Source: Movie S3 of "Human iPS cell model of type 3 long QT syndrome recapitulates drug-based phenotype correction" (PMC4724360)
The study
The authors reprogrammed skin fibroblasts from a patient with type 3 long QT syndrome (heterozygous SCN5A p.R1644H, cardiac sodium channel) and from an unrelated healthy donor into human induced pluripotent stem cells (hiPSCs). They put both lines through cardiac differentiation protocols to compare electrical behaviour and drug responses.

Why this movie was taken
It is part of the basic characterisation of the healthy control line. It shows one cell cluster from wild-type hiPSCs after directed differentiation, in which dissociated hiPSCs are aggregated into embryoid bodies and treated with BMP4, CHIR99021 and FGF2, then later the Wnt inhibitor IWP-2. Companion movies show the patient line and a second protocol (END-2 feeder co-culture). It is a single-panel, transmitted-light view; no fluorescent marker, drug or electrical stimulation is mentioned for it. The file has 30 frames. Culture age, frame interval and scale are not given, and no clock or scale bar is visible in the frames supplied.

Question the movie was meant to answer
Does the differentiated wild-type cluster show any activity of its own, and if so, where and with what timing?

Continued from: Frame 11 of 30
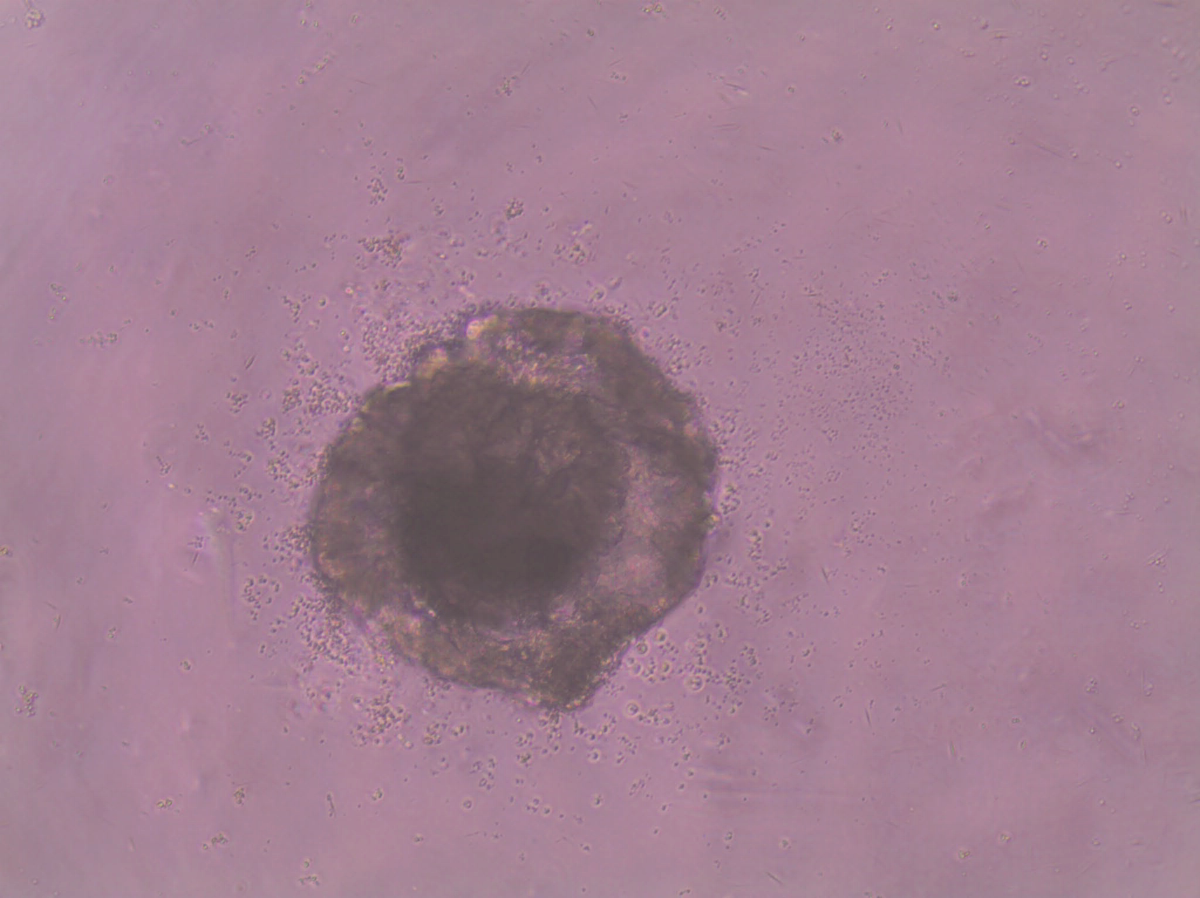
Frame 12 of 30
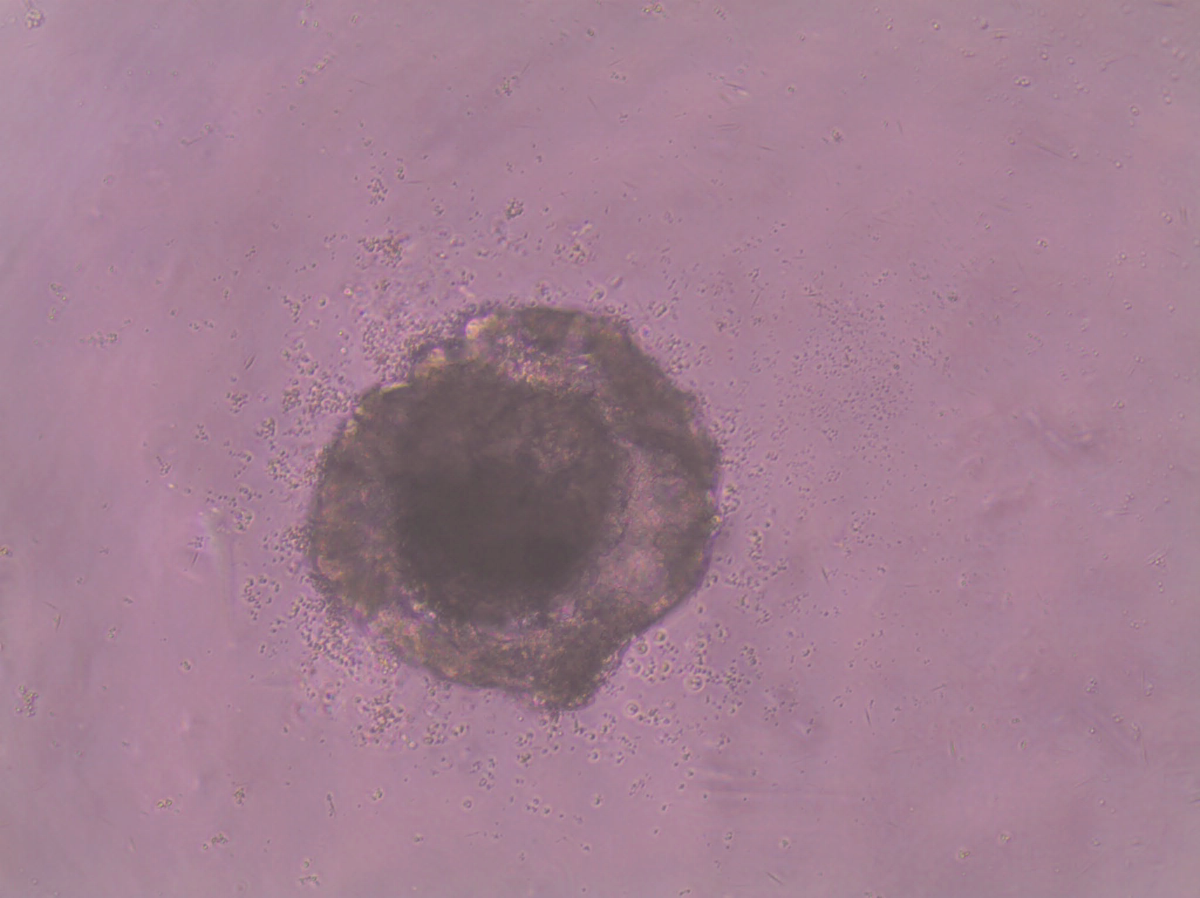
The embryoid body is relaxing at its fastest, and the recoil now clearly includes the lobe, which was still drawn to a point a frame ago. Its tip becomes blunter and the straightened flank beside it regains a shallow inward curve, much closer to the resting form. The flank with the broad pale pocket makes its largest outward step, about a third of its inward travel, and fills out into a smooth, rounded margin. The opposite margin also moves back out, and the pale crescent beside the core has shrunk almost to the short streak seen at rest. The shed cells have not moved.

Recovery in several regions strengthens the case for a true contraction-relaxation cycle. Cytosolic calcium is probably falling in the cardiomyocytes, so cross-bridges detach and stretched matrix and non-muscle tissue restore the shape. The lobe's slightly later recovery need not mean a later repolarisation there; a lobe pulled passively would recover only once tension elsewhere dropped. A second contraction is still needed to show rhythm.

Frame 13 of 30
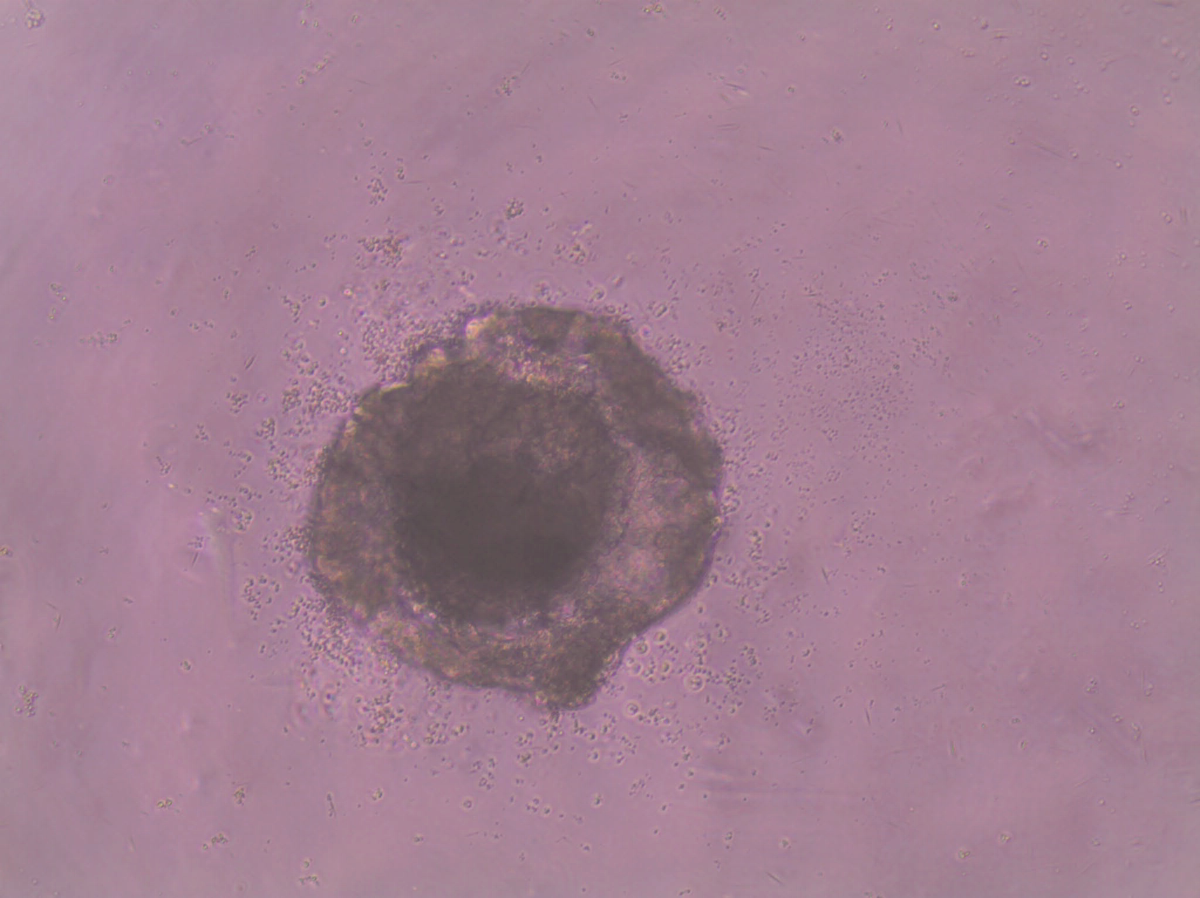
The embryoid body is in the late, slower part of its relaxation. The flank with the broad pale pocket eases outward again, but by only about half its previous step, the inward curve between it and the lobe deepens a little, and the lobe stays blunt. Rim texture beside the core is somewhat crisper, which suggests that this tissue is slowing down, while the shed cells still hold their places.

A large early recoil followed by a smaller creep is what a viscoelastic tissue would do as force declines. Most cross-bridges have probably detached, with the last cytosolic calcium being cleared while matrix and non-muscle cells settle back more slowly. Residual active tension could give the same slow tail, and movement alone cannot separate the two. The flank still lies about a fifth of its travel short of its resting position, so a full return is not yet shown, and there is no sign of a second contraction.

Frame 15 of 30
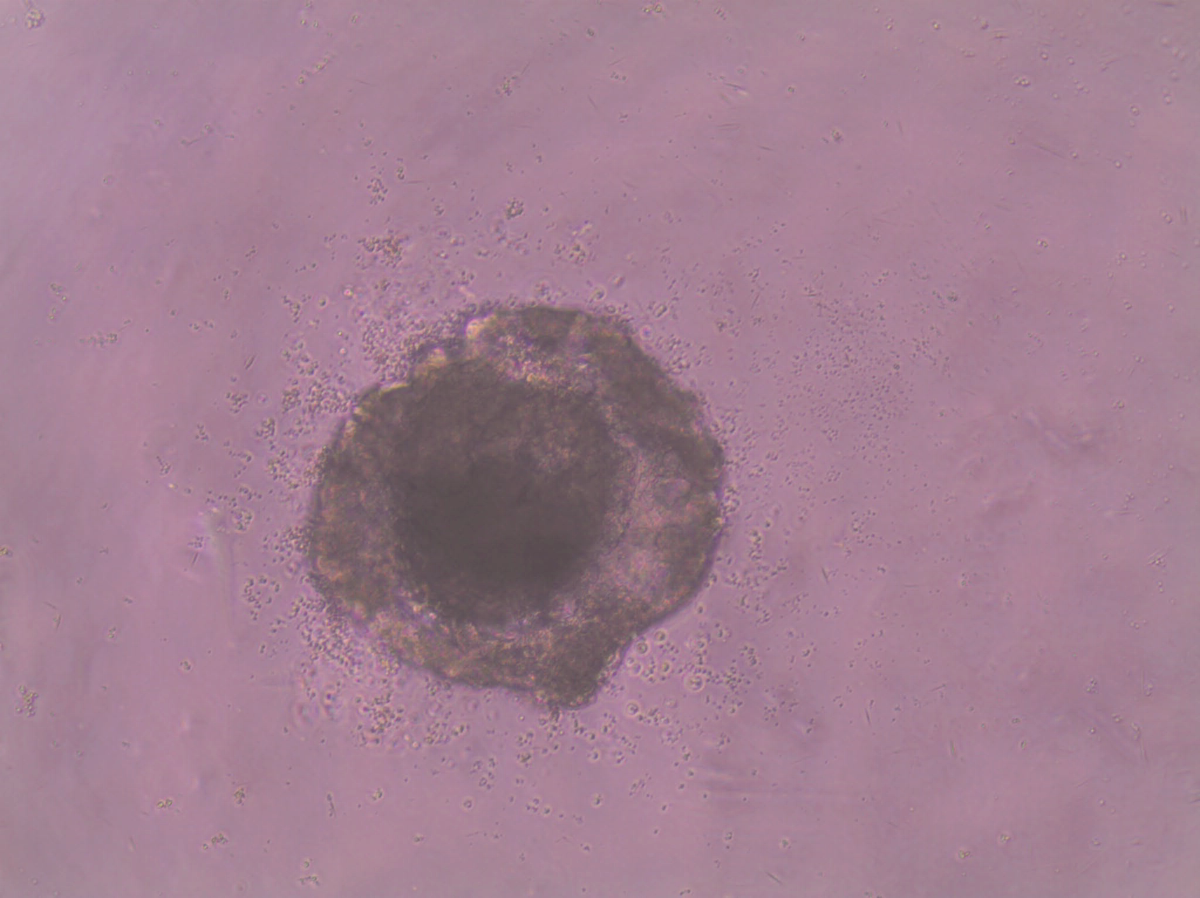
The embryoid body has almost finished relaxing, and what movement remains is a slow settling. The flank with the broad pale pocket eases out by a last small amount, the inward curve between it and the lobe deepens slightly, and a rounded profile, perhaps a small cavity or cyst, becomes easier to see inside the pocket. The core edge, the far rim and the shed cells hardly change.

The shrinking steps from frame to frame fit force that has largely gone, leaving matrix and non-muscle cells to creep back passively. Most cardiomyocytes have probably repolarised and brought cytosolic calcium close to its diastolic level, though a little residual tension cannot be excluded. Recoil took longer than the initial shortening, which is common in cardiac tissue because calcium removal and passive recoil are slower than calcium release. No second contraction has begun, so one cycle is now nearly complete but its rhythm is still unknown.

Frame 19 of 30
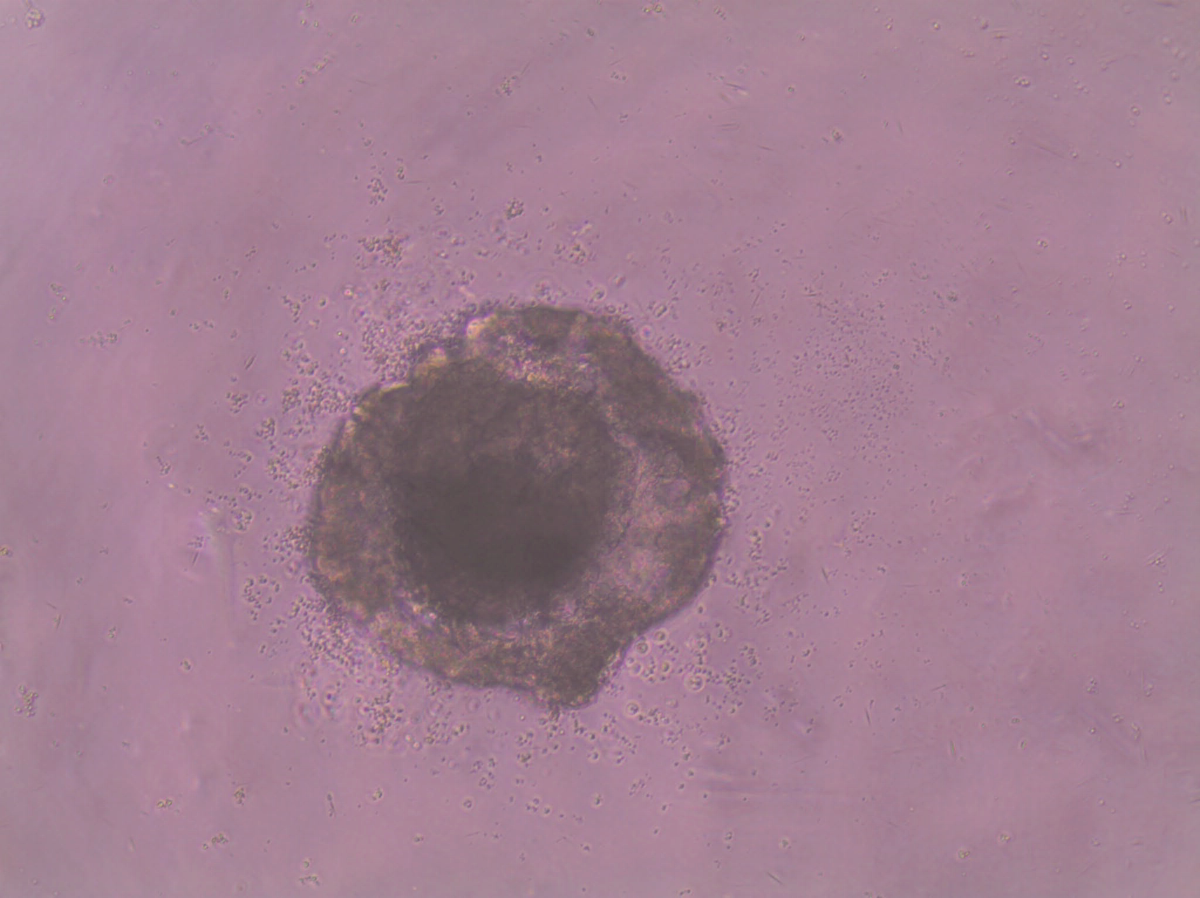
The embryoid body has come almost to rest, and no second contraction begins in this interval. The flank with the broad pale pocket creeps outward by less than a tenth of its earlier travel, the rounded profile inside it, the blunt lobe and the core edge hold their shape, and the pale crescent has returned to its resting form. The cardiomyocytes are probably in diastole again, with cytosolic calcium low and sarcomeres relaxed. Any pacemaker cells would be drifting back toward threshold, which movement cannot show.

This late creep repeats what the tissue did as the movie opened: frames 16–19 match frames 1–4 closely, in both outline and direction of drift. The movie therefore probably began in the tail of an earlier contraction, about 15 frames ahead of this one, although that contraction itself was not recorded.

Active movement followed by renewed quiet supports one spontaneous beat between quiet periods. Since it began around frame 7 and nothing has started by frame 19, any next visible beat comes at least thirteen frames later, but regular rhythm is unproven and the rate cannot be calculated.

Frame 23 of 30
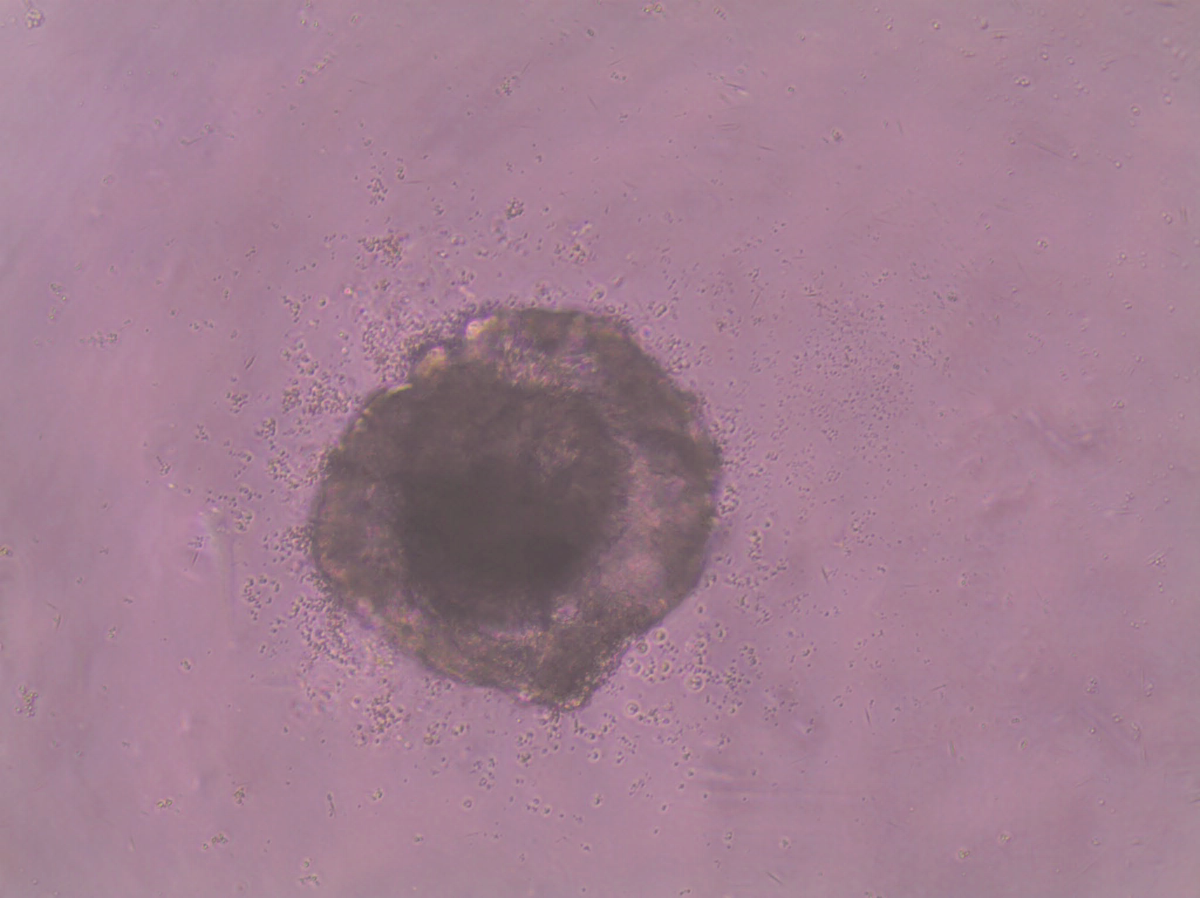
The embryoid body begins a second contraction, the repeat that was needed to show spontaneous beating. The tissue rests through frame 21. At frame 22 it starts to move slightly in the rim beside the lobe, in the part of the pale pocket next to the core and in the granular rim opposite the lobe, while the margin of the pale-pocket flank is still at rest. At frame 23 most of the body deforms: the lobe sharpens, the inward curve on its flank flattens, both side margins draw in, and texture blurs across the rim and the rounded profile in the pocket. The shed cells stay put.

The same regions deform as in the first beat, so the same coupled cardiomyocytes are probably being activated again. Pacemaking cells likely reached threshold unaided, and calcium release is shortening sarcomeres. The order repeats too: tissue near the core and beside the lobe moves first, and the outer margin of the pocket flank follows a frame later. That could reflect spread of excitation, or a core that shortens first and only then takes up the slack in this flank.

The first moving frames are 15 apart, 7 and 22, with quiet tissue between. One full interval cannot establish regularity, and without a frame interval it gives no rate.

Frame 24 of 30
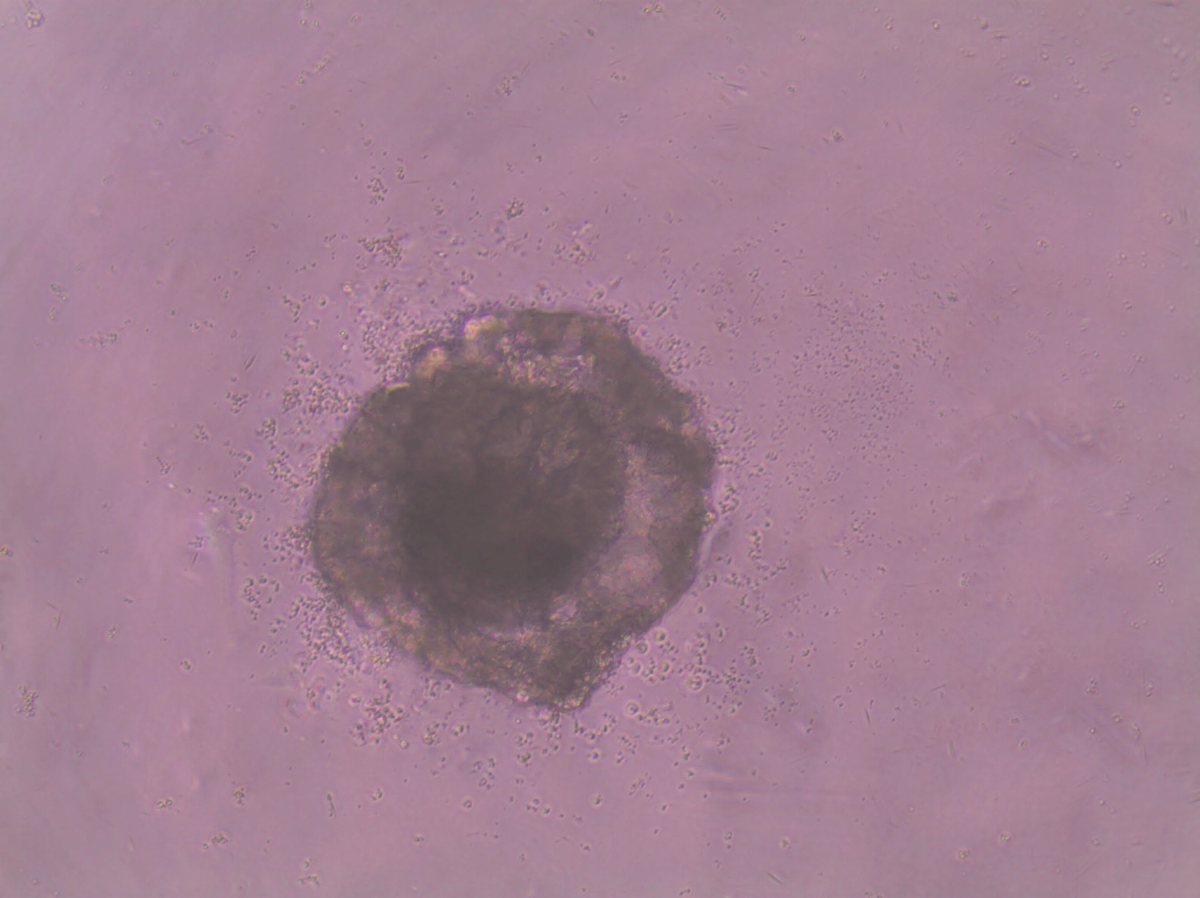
The embryoid body drives its second contraction close to full shortening, repeating the first beat's deformation. The flank with the broad pale pocket pulls toward the core and its smooth curve becomes angular and notched, with the faint edge again left just outside it. The lobe stays pointed, and the rim texture that was blurred a frame ago is crisper, so most of the tissue has slowed. Cytosolic calcium is probably near its peak, with cross-bridges holding force.

The return of the same notch suggests a stable mechanical arrangement: either cardiomyocytes concentrated in this flank, or soft tissue there that buckles whenever the core pulls.

The flank has come in as far as at the same stage of beat one, about 4% of the aggregate's width, and again two frames after the first visible movement. Frames 23 and 24 match frames 8 and 9 almost exactly, so shortening in the two beats is about 15 frames apart. One interval still cannot show regularity.

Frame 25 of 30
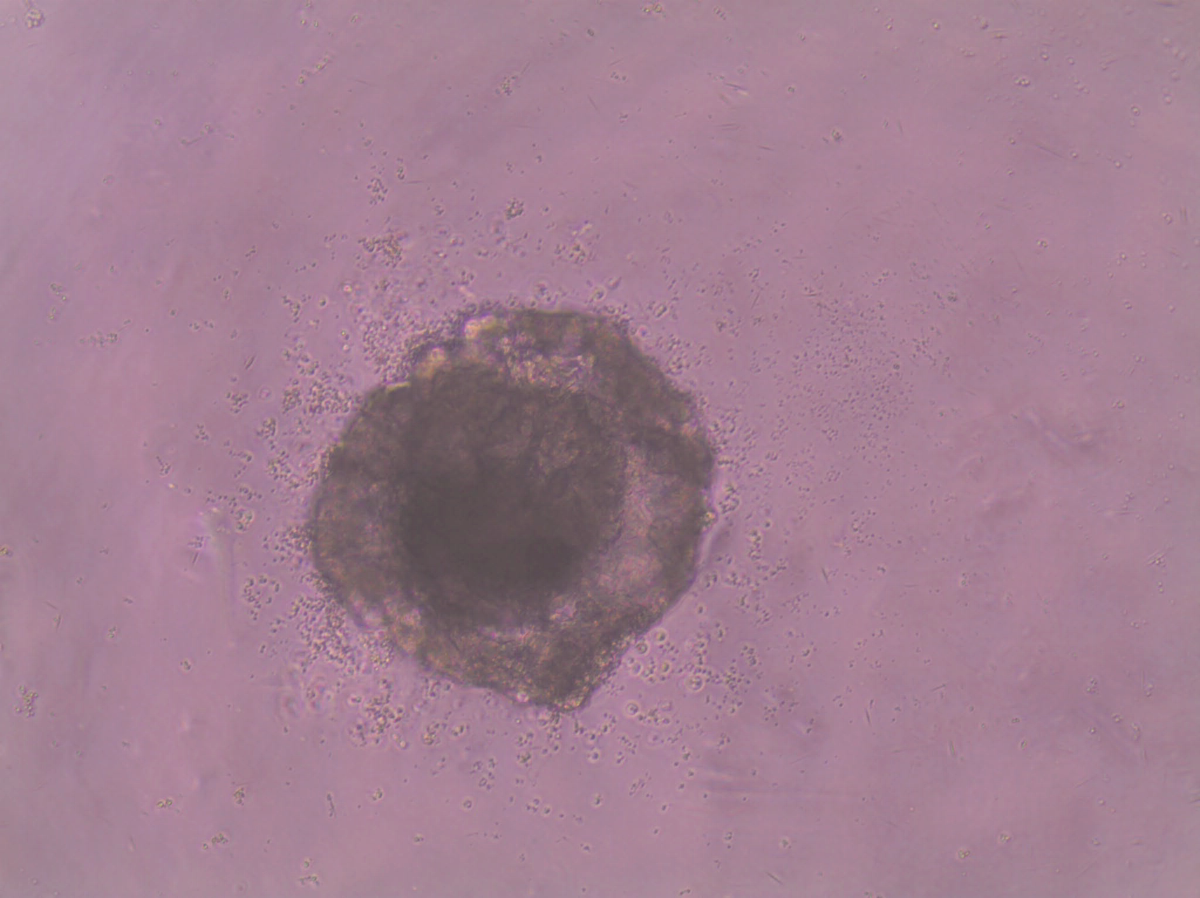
The embryoid body holds its second contraction, with no clear further shortening and no recoil. The flank with the broad pale pocket stays angular and notched with the faint edge still separated from it, the lobe remains pointed, and differences in rim texture are too slight to count as new movement.

This repeats the hold at frame 10, so the plateau appears to be a reproducible part of this cluster's beat. Cross-bridge force is probably balanced by stretched matrix and non-muscle tissue while cytosolic calcium remains raised. The cardiomyocyte membranes may already be repolarising, because force outlasts the electrical events that trigger it, so the hold is not a readout of action potential duration.

The match between frames 10 and 25 supports the spacing of about 15 frames. If the second beat keeps the first one's time course, the flank should begin to recoil around the next frame.

